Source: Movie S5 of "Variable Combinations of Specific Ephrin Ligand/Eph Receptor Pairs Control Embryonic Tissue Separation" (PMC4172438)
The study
The authors use early Xenopus gastrulae to ask how ephrin ligands and Eph receptors, cell-surface contact cues, act together with cadherin cell-cell adhesion at contacts between cells of the same tissue and of different tissues. They change levels of these molecules with antisense morpholinos (MO) or injected mRNA.

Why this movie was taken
It is one of a set filming contacts between single mesoderm cells under different conditions. Here the cells come from embryos injected with cadherin MO, giving a mild depletion (about 30%). Tissue was dissociated and the cells plated on fibronectin-coated glass. The bright outlines are a membrane-targeted fluorescent protein (GFP or Cherry; which one is not stated for this movie), shown in greyscale in a single panel. Spinning-disc confocal, 40x oil objective; two to three z planes merged. Images were taken every 2 to 5 min; the exact interval, duration and scale are not given for this file, and playback repeats frames. Arrowheads or arrows, if seen, are the authors' annotations.

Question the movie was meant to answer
How do contacts between mesoderm cells behave over time when cadherin is reduced?

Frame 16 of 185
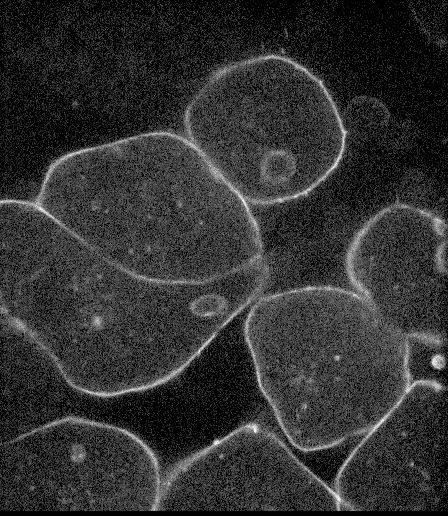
These are prechordal-type or other gastrula mesoderm cells, taken out of the embryo and left to re-form contacts on fibronectin, which they grip through integrins. C-cadherin is the main cadherin of the Xenopus gastrula (PMC10861091): it joins neighbours and, by linking to actin and locally lowering cortical tension, lets a contact widen (PMC5537356). Ephrin-Eph signalling works the other way, typically raising actomyosin contractility through Rho and pulling membranes apart. Mesoderm cells carry both ephrins and Ephs (PMC8633894), so contacts within the tissue may depend on enough cadherin to hold this repulsion in check. The movie tests that balance with cadherin reduced by only about 30%.

At this point the cells still adhere. Two neighbours share a long, smoothly curved interface, so the remaining cadherin can support a broad contact. The rounder cell beside them keeps a shorter one. The central cell lies against its right-hand neighbour along a blurred, probably overlapping edge and against the lower-right cell along a flat side, but meets the pair only at a corner, and a narrow cleft separates it from the cell below. Convex free edges suggest a tense cortex, though the membrane marker reports neither tension nor cadherin. Membrane-bounded rings inside two cells are probably large vesicles or nuclear envelopes. One frame cannot show whether the gaps are opening, closing or simply reflect plating density.

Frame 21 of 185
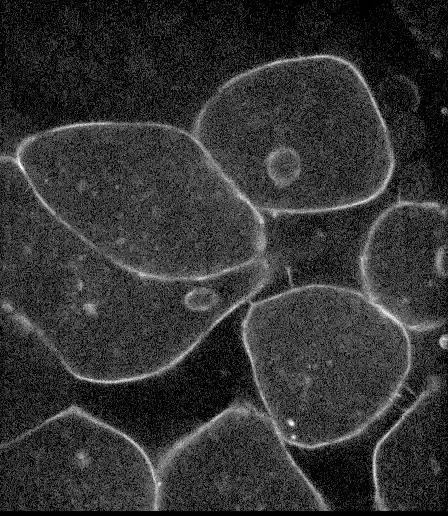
Contacts in this group are being exchanged selectively. The cell at the lower right has come away from both neighbours it touched, opening a continuous gap, and fine membrane threads reach into the cleft where it had lain against the central cell. These are probably retraction fibres or tethers at the last adhesive spots, suggesting that the membranes were pulled apart while still partly attached. At least this gap, then, is newly opened and not just a result of plating density.

On the neighbouring side the central cell gains a contact: the narrow cleft that separated it from the cell below has closed, and their membranes merge along a short stretch. The remaining cadherin can therefore start a new contact while another fails. The elongated pair keeps its long interface, and the upper cell stays attached while its free side extends away, probably by spreading or crawling on fibronectin. The right-hand cell has rounded up but remains joined to the central cell.

Reduced cadherin may let ephrin-Eph-driven contractility win at weaker contacts, but traction from a cell migrating away could also peel them apart. The membrane marker cannot separate these causes.

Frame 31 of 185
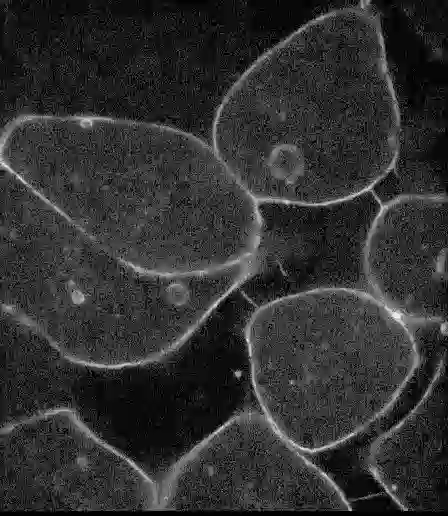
Separation is spreading through the group, but contacts give way gradually, shrinking to fine membrane links before they part. The central cell has lost its corner contact with the lower member of the elongated pair and is held to it by one thin, straight tether. A similar strand joins the upper cell to the right-hand cell, whose corners first touched and then drew apart, so this new contact lasted only briefly. Straight strands suggest links under tension, anchored by small adhesive spots that outlast the broader contact.

The upper cell draws out into a point on its free side while its contact with the elongated cell shortens, so its own traction on fibronectin probably helps peel that interface. This strengthens the migration explanation there without excluding ephrin-Eph contractility.

Adhesion is not failing everywhere: the elongated pair keeps its long interface, and the central cell's contact with the cell below lengthens somewhat. The lower-right cell stays detached, though a strand links it to that same lower neighbour.

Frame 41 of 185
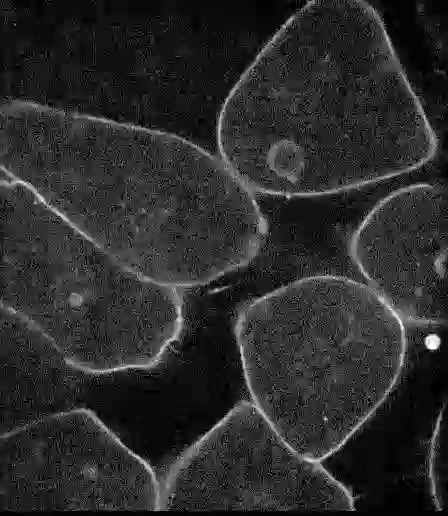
The lower member of the elongated pair has abruptly pulled back its end, so the pair's interface, which had held until now, unzips from that side. Most of the retraction comes early. The edge is ragged at first, then rounds up with wrinkles and short fibres, probably excess membrane and last attachments left as the cortex contracts and grips on fibronectin release. The tether to the central cell is lost, although that cell does not retreat, so the gap widens mainly by this cell's own withdrawal. Contractility, perhaps ephrin-Eph-driven, fits well, but ordinary rear retraction during crawling would look similar.

The strand between the upper and right-hand cells is also gone as the upper cell spreads a broad corner outward. The lower-right cell moves farther away and its threads disappear, probably snapped, retracted or out of focus.

The central cell meanwhile broadens its contact with the right-hand cell and keeps its lower one. Mildly reduced cadherin therefore still supports contact growth, while other contacts fail.

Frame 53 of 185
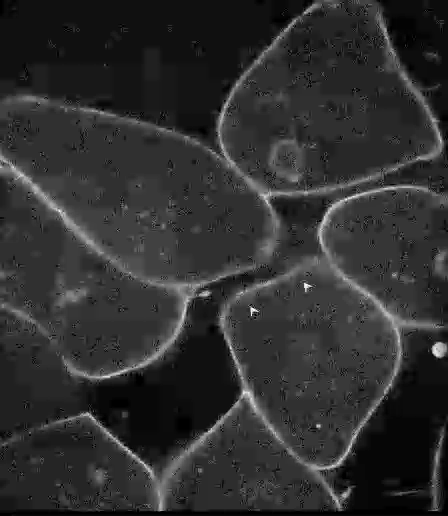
The group now turns from separation to renewed contact: cells spread back into the gap that retraction had opened. The central cell, rounded on its free side before, pushes a broad, angular front toward the elongated pair. Its diffuse, faint tip beside the right-hand cell is probably a thin protrusion gripping fibronectin. The right-hand cell advances into the same gap, and the interface between the two lengthens markedly, so the remaining cadherin still lets membranes zip together where cells push against each other.

Only a narrow cleft now separates the central cell from the upper elongated cell. The authors' arrowheads mark this approaching edge, but the membranes have not visibly joined along it, so proximity is not yet adhesion.

The retracted cell's end has smoothed, and its contact with its partner has regained a little length, so that unzipping has stopped for now. Contact loss here is thus locally reversible, which fits shifting competition between adhesion and contractility or simply alternating crawling and retraction.

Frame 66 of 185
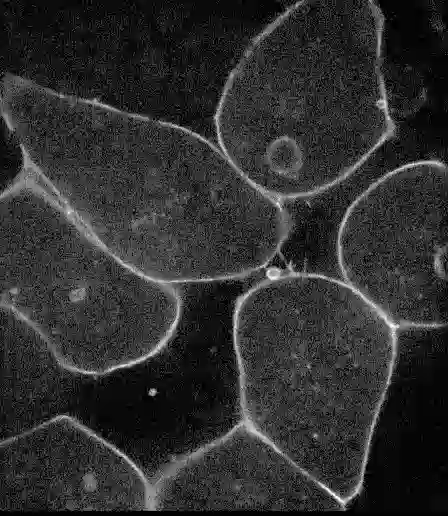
The approaching cells briefly joined, then separated again. The central cell first closed the cleft and pressed along the upper elongated cell. Their membranes met near both ends of the interface (the authors' arrows) but enclosed a slender gap between them, so the contact was probably only patchily adhesive.

It did not last. The central cell's angular front rounded up and the neighbours parted, leaving branched threads and a small membrane-bounded sphere, perhaps a bleb or a torn-off piece of membrane. Threads show that some spots had adhered. Rounding and withdrawal after contact fit ephrin-Eph-driven contractility outweighing reduced cadherin, but a crawling cell's normal retraction remains possible.

The upper cell also pulled in its outer corner, reopening its gap with the right-hand cell, whose contact with the central cell shortened. The elongated pair's interface shortened again at its retracted end and split at the opposite end, so its pause was temporary. The central cell's lower contact persisted.

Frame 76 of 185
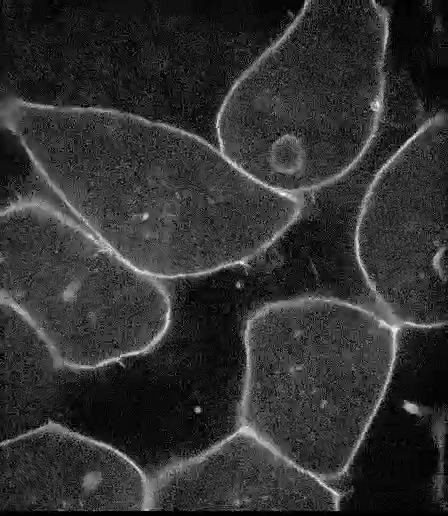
The central cell is losing contacts on several sides. The last threads to the upper elongated cell give way first, and the gap there keeps widening. A short membrane stub stays on the elongated cell, probably the remains of one of these tethers. A small sphere lies free in the gap, but similar free particles drift through the neighbouring gap, so it need not be the one seen at the contact.

The central cell's interface with the right-hand cell shrinks steadily toward their shared corner as the right-hand cell draws out into a point on its far side. That stretching suggests traction on fibronectin helps peel this contact. Its lower contact, persistent until now, also shortens at its outer end. The elongated pair's split opens into a wide cleft, leaving only a short interface.

By contrast, the elongated cell extends a corner along the upper cell, lengthening their contact even as the upper cell's far side narrows. One cell thus gains and loses contacts at once, so the balance of adhesion against contractility or traction is probably set locally.

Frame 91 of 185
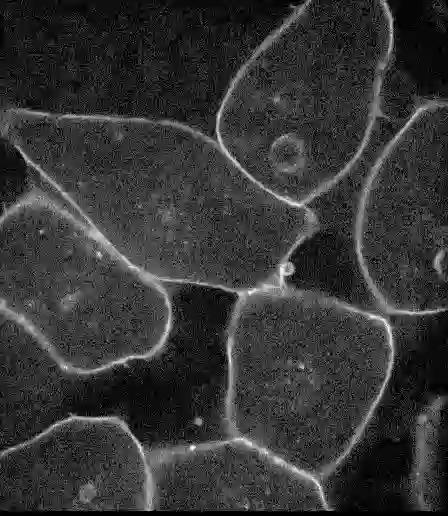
The central and elongated cells have rebuilt the contact they lost, so with mildly reduced cadherin separation is still not final. The elongated cell first flattens its facing edge and pushes out a blunt corner with a diffuse fringe, probably a thin protrusion gripping fibronectin. The central cell's upper corner, marked by the authors' arrowhead, then advances, and the membranes meet within a single imaging step, so the act of joining itself, which could take up to a few minutes, is not resolved.

The new interface is short, bright and kinked, with a small membrane loop at one end. The brightness probably reflects doubled or folded membrane and does not show cadherin recruitment.

The central cell keeps its lower contact and a small corner contact with the right-hand cell, while the elongated cell stays joined to the upper cell. This second rejoining fits repeated cycles of adhesion and detachment; whether it widens will show whether adhesion now outweighs contractility.

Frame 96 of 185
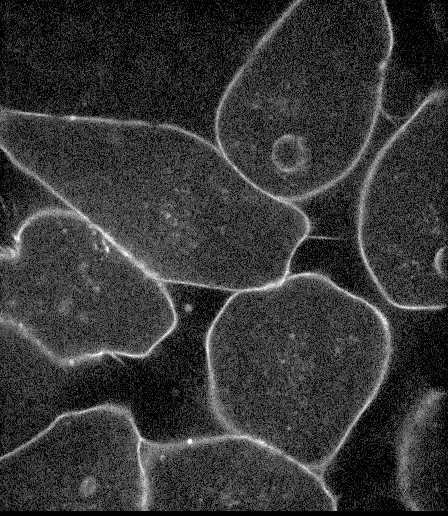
The rebuilt contact between the central and elongated cells holds and relaxes: its kink and small membrane loop are gone, leaving a smooth, curved interface. The slack membrane was probably pulled flat or taken back in as the two cortices settled together. The contact has hardly lengthened, though, so adhesion holds here without clearly winning. The central cell instead rounds, bulging past its neighbour's corner and out on its opposite free side, and it loses the corner contact with the right-hand cell. This again fits a contractile cortex competing with reduced cadherin, while the lower contact persists.

The elongated cell leaves a thin straight fibre in the gap facing the right-hand cell, probably a retraction fibre or filopodium, and its contact with the upper cell shortens slightly. Its partner pulls in its far end, forming a notch and a rounded lobe, yet keeps their shared interface. The lower-right cell spreads back toward the group.

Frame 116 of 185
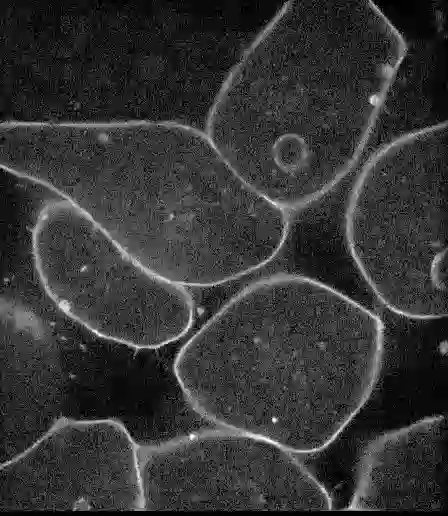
The rebuilt contact between the central and elongated cells has failed. It first shrank to less than half its length, at the place the authors' arrow had marked for detachment, then the membranes parted and a narrow gap opened, so rejoining did not mature into stable adhesion. The elongated cell's blunt corner rounded off as this happened. Contractility, perhaps ephrin-Eph-driven, fits this loss, but so does withdrawn traction.

The elongated cell's partner pulls in its far end abruptly, leaving fibres and membrane debris, then smooths into a compact bean shape. This looks like rear detachment from fibronectin with cortical contraction. Its interface with the elongated cell not only survives but lengthens by roughly half; bright beads that appear along it during the retraction then fade, probably gathered membrane being flattened or taken in. Retraction therefore need not break a neighbouring contact and may even free the cell to widen it.

The partner's opposite end and the central cell's new corner now approach closely without clearly joining. The central cell also comes back near the right-hand cell, while its lower contact persists but peels at its outer end.

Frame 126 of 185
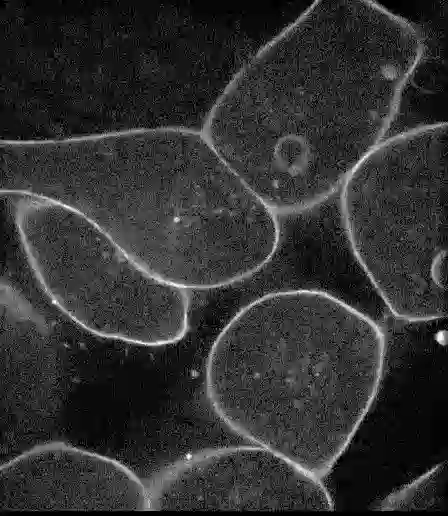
The group exchanges contacts again: the central cell withdraws from the elongated pair while the upper and right-hand cells join. The approach I described beside the partner cell did not mature. The central cell's corner first shows a short ragged thread, then pulls back quickly and rounds, opening a wide gap. A contractile cortex, perhaps under ephrin-Eph control, or rear release from fibronectin would fit.

The central cell's lower contact peels at the end nearer this gap but zips along to a sharp corner at the other, so it shifts with little net change in length. Adhesion is probably remade there as fast as it is lost.

The upper and right-hand cells close their narrow gap, touch, then flatten into a lengthening interface, so the remaining cadherin still supports new contact. The partner also re-extends its far end along the elongated cell, lengthening their interface and reversing its earlier rounding. Meanwhile the lower-right cell retreats again, and the two cells at the bottom lose part of their shared contact.

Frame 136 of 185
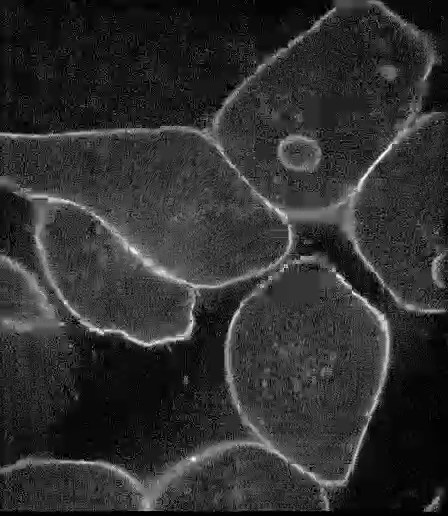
The central cell reverses its withdrawal and pushes back toward the elongated cell. Its rounded upper side first becomes angular, then narrows into a front that fills much of the gap, while its far side draws in and its lower corner extends along the cell below. This two-ended stretching suggests traction on fibronectin, not uniform cortical rounding. The front now lies against or very near the elongated cell, but image compression blurs this edge, so I cannot call it a joined contact.

Adhesion gains elsewhere: the interface between the upper and right-hand cells keeps lengthening and straightening, and the central cell's lower contact grows modestly at its outer end. Mildly reduced cadherin therefore still supports contact growth at two sites at once.

The partner pulls in its far end again, and its free margin wrinkles as bright beads reappear along its interface with the elongated cell, probably gathered slack membrane. That interface holds, again showing that retraction need not break adhesion.

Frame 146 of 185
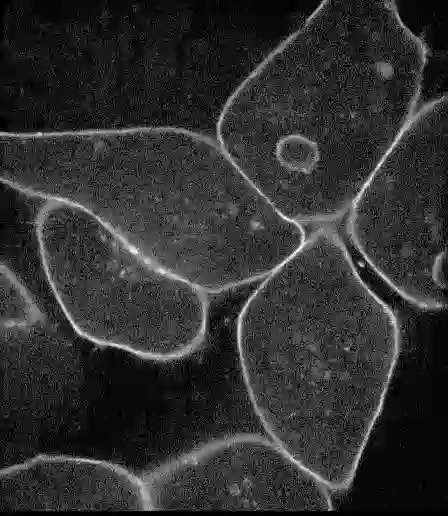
The central cell rejoins the elongated cell, a third contact between this pair, so separation with mildly reduced cadherin remains reversible. The earlier uncertainty now resolves: their edges first lay side by side, touching over a short stretch at most (the authors' arrowhead), then became one straight, bright interface. Meanwhile the central cell's rounded front sharpened into a faint tip that reaches the junction of the upper, elongated and right-hand cells. That tip is probably a thin protrusion pulling on fibronectin, which brings membranes close enough for the remaining cadherin to zip them together.

The elongated cell's blunt end is drawn into a corner where the contact ends, suggesting that adhesion or traction locally overcomes cortical tension. A narrow cleft still separates the central cell from the right-hand cell, so the closing is selective.

The contact between the upper and right-hand cells and the central cell's lower contact both hold. The partner's wrinkled margin smooths and rounds, probably as its cortex takes up slack, without losing its interface, though beads persist there.

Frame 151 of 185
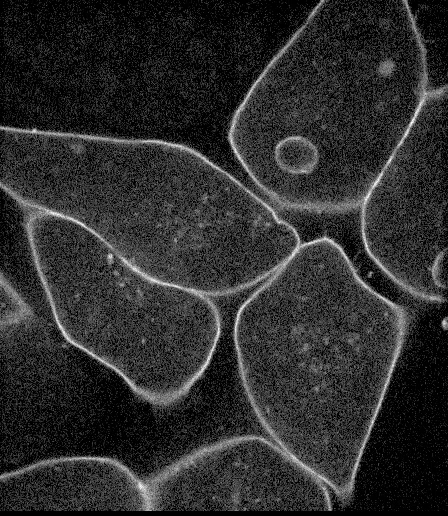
The group loosens again at the point where four cells had converged. The third contact between the central and elongated cells survives, but it has already shortened by about a third, unzipping from the end facing the partner cell while its outer corner still holds. The central cell's faint tip draws back and blunts as the upper cell's lower margin pulls away, so a gap opens between them and the right-hand cell. That tip had reached its neighbours without forming a lasting bond.

The upper cell also peels from the elongated cell: a cleft runs down most of their former interface, leaving a short contact near its inner end. Yet the upper cell's contact with the right-hand cell lengthens at its outer end. Shifting traction or contractility, perhaps ephrin-Eph-driven, therefore seems to overcome reduced cadherin at one face of a cell but not another.

The partner spreads its free side into a broad lobe with a diffuse edge, probably a protrusion on fibronectin. Its shared interface holds and loses its beads; puncta just inside the partner may be internalised membrane, though some were there before. The central cell's lower contact persists.

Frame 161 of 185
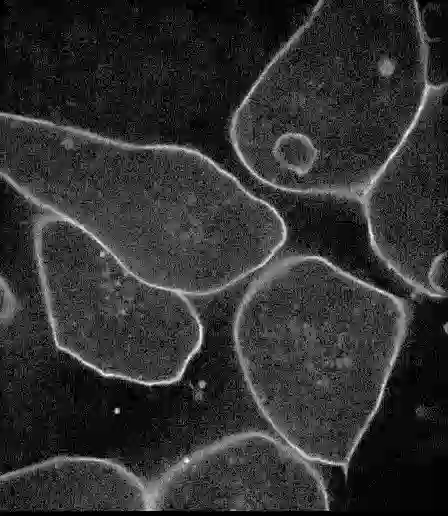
The third contact between the central and elongated cells has now failed as well, so with mildly reduced cadherin this pair repeatedly joins without staying joined. A narrow cleft runs along the whole former interface, and both cells round off where they had met. The central cell loses adhesion on its opposite side too: its lower corner pulls back, leaving a short retraction fibre, and the contact below peels from its outer end. The authors' arrows mark these two contacts just before the change.

Simultaneous rounding and shortening suggest contraction across the central cell, perhaps ephrin-Eph-driven, though release from fibronectin would look similar. Its diffuse upper edge is probably sloping membrane or a thin protrusion, so it may still be probing the gap.

The partner withdraws its broad lobe, leaving membrane fragments, and its interface with the elongated cell shortens but survives. The last contact between the upper and elongated cells also appears lost, while the upper and right-hand cells stay joined. Loss is widespread but still selective.

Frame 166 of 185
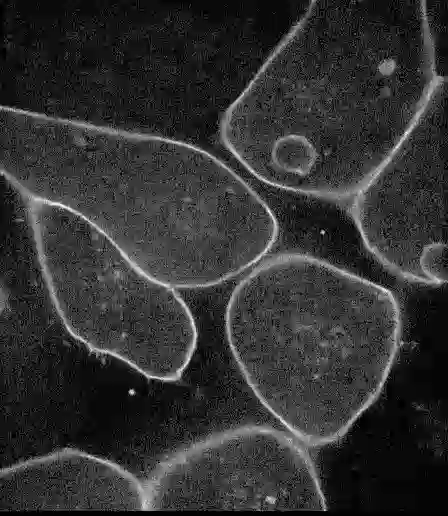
The central cell completes its retraction. The pointed lower corner and its fibre are gone, the cell has rounded up, and its contact with the cell below has shrunk to a short patch. Faint remnants lie outside its retreating side, probably retraction fibres or membrane left on fibronectin, so release from the substrate likely contributes alongside any ephrin-Eph-driven contractility. The narrow cleft to the elongated cell remains, with no clear rejoining.

The partner also pulls in its free corner, and the margin becomes wrinkled and indented with short fibres outside it, like its earlier retractions. Its opposite end draws out along the elongated cell, so their interface lengthens slightly. The partner thus loses grip on one side while gaining cell contact on another.

The interface between the upper and right-hand cells lengthens too, as the right-hand cell draws a corner toward the gap. Mildly reduced cadherin therefore supports lasting contacts at these two sites, while the central cell's contacts keep failing.

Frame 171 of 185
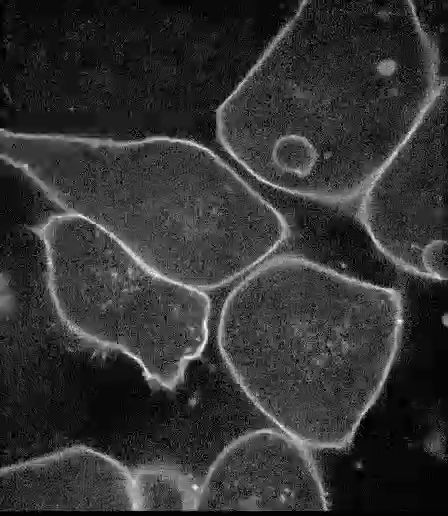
The partner cell shifts its contact with the elongated cell but also gives part of it up. The end that had drawn out along its neighbour peels back into a short spike, while the opposite end zips a little further along toward the central cell. The gain does not make up for the loss: the interface ends about a fifth shorter, roughly the length it had before it was drawn out. Adhesion is thus probably remade at one end while more of it is released at the other.

The partner's free corner is now jagged and fringed by short fibres, suggesting a cortex contracting while a few fibronectin grips hold. Its side bulges toward the central cell, leaving a narrow, unjoined gap. The elongated cell thins into a tail and sharpens its opposite end, which fits traction, but clefts still separate it from the central and upper cells: closeness alone does not produce adhesion here.

The central cell regrows an angular lower corner, so its rounding was temporary. The cell below withdraws its diffuse shoulder from its neighbour, exposing membrane between them, perhaps another cell. The upper and right-hand cells stay joined.

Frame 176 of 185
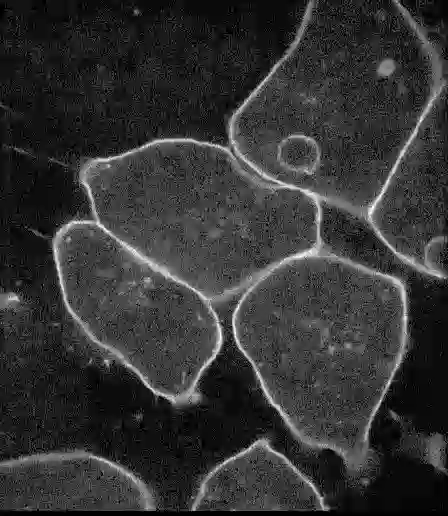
The elongated cell releases its tail and rejoins two neighbours, all within one abrupt step, so the order of events is hidden. Its rear is now blunt, with thin straight retraction fibres left along its former path, while its opposite end has advanced into the gap. This supports traction on fibronectin: once the rear grip fails, the cell body moves forward and brings membranes together. The clefts I described as unjoined have largely closed. The new interface with the upper cell still encloses a slender gap, and a fourth contact with the central cell is bright at its outer corner but diffuse further in, so adhesion may be patchy.

Elsewhere adhesion fails. The central cell loses its long-lived lower contact and sends a faint, probably thin protrusion from its lower corner. The cell below keeps a pointed tip, probably where they last adhered, and also parts from its other neighbour. The partner's jagged margin smooths while its interface with the elongated cell survives. With cadherin mildly reduced, even durable contacts can break, yet new ones still form.

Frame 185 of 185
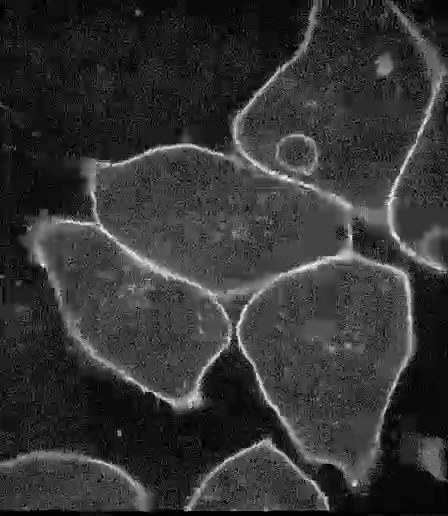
The elongated cell's new contacts strengthen in the last step of the movie. Its front advances further between the upper and central cells, lengthening both interfaces. The slender gap against the upper cell is no longer resolved and a single junction runs there, so patchy contact may have zipped together through the remaining cadherin, although coarse compression over this edge leaves it uncertain. The fourth contact with the central cell extends at its outer corner but stays diffuse further in, so full adhesion there is unproven. Only one image shows this final state, so how long it lasts is unknown.

The partner re-extends its free end with a fuzzy margin, probably gripping fibronectin, while its other side almost touches the central cell without clearly joining. The right-hand cell blunts its inner corner but stays attached to the upper cell, whose diffuse lower edge follows it. The central cell's lower contact remains lost.

With cadherin mildly reduced, these cells can still adhere, but most contacts followed here kept forming and failing. That fits adhesion only narrowly balancing contractility, perhaps ephrin-Eph-driven, though crawling contributes and no control is shown here.

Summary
These Xenopus gastrula mesoderm cells grip fibronectin through integrins and neighbours through C-cadherin, the main gastrula cadherin, while ephrin-Eph signalling typically raises contractility and drives membranes apart. With cadherin mildly depleted, they kept rebuilding and losing contacts. The file holds 28 distinct images, each repeated; at 2–5 min apiece the film would cover about 1–2 h. At frame 16 some neighbours shared broad interfaces. By frames 21–41 the lower-right cell pulled away, leaving threads, and the elongated cell's partner abruptly withdrew an end, while the central cell gained a contact with the cell below. The central and elongated cells then cycled: they joined patchily and parted by frame 66, rejoined by 91, parted by 111, rejoined by 146, parted by 161, and were partly rejoined by 176. Each completed contact was seen in only about one to three images. Others outlasted these. The elongated pair's interface shrank, grew and shifted but was never lost, and the upper and right-hand cells, after a brief touch near frame 26, stayed joined from frame 121. The central cell's lower contact, made by frame 21, broke only by 176. Probably local adhesion, cortical contraction and traction set each outcome.

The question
With cadherin reduced, mesoderm contacts become unstable but are not abolished: cells still zip membranes together, then often retract, round up and leave threads. Frames 53–66, 88–111 and 146–161 show this cycling best; the authors' arrowheads mark attachments and their arrows detachments. Frame 121 onward shows a lasting new contact, so instability is not uniform. The movie has no control of its own, but its companions supply one each. In the control movie (S4), a contact formed between neighbours early on persists to the end. With EphB4 also depleted (S6), cells join progressively and stay joined, which the authors take to show that the repulsion here is due to ephrin-Eph signalling. A review likewise reports that cadherin depletion raises homotypic tension and repulsion (PMC8633894). These are single examples, and the membrane marker reports neither signalling, cadherin nor tension, so within this movie crawling on fibronectin could still produce some of the separations.

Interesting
1. The elongated pair's interface grew by about half while the partner pulled in its far end (frames 96–116), and later released at one end while zipping slightly at the other, with a net loss of about a fifth (frame 171). In S6 a cell also withdraws a long free end without parting from its neighbours (frames 116–140). Retraction alone thus need not break a contact. I am fairly sure of the movements, unsure of the mechanism. Tagged C-cadherin with photobleaching, plus an Eph activity reporter, could test it.

2. The elongated cell releases its tail as its front gains two contacts (frames 171–176). Substrate release may let a cell advance and make contacts, so traction could help create as well as break them. Confidence is moderate, because both changes fall within one imaging step and their order is hidden. Faster imaging with traction force microscopy, or non-adhesive glass, would help.

3. Beads along the elongated pair's interface appear twice when the partner retracts (frames 106 and 131) and fade each time, the second by frame 151, with puncta inside the partner. They are not obvious at its retraction near frame 171. Cells may internalise slack membrane, perhaps with cadherin or ephrin-Eph complexes. Confidence is low. Labelled proteins and blocked endocytosis could test this.

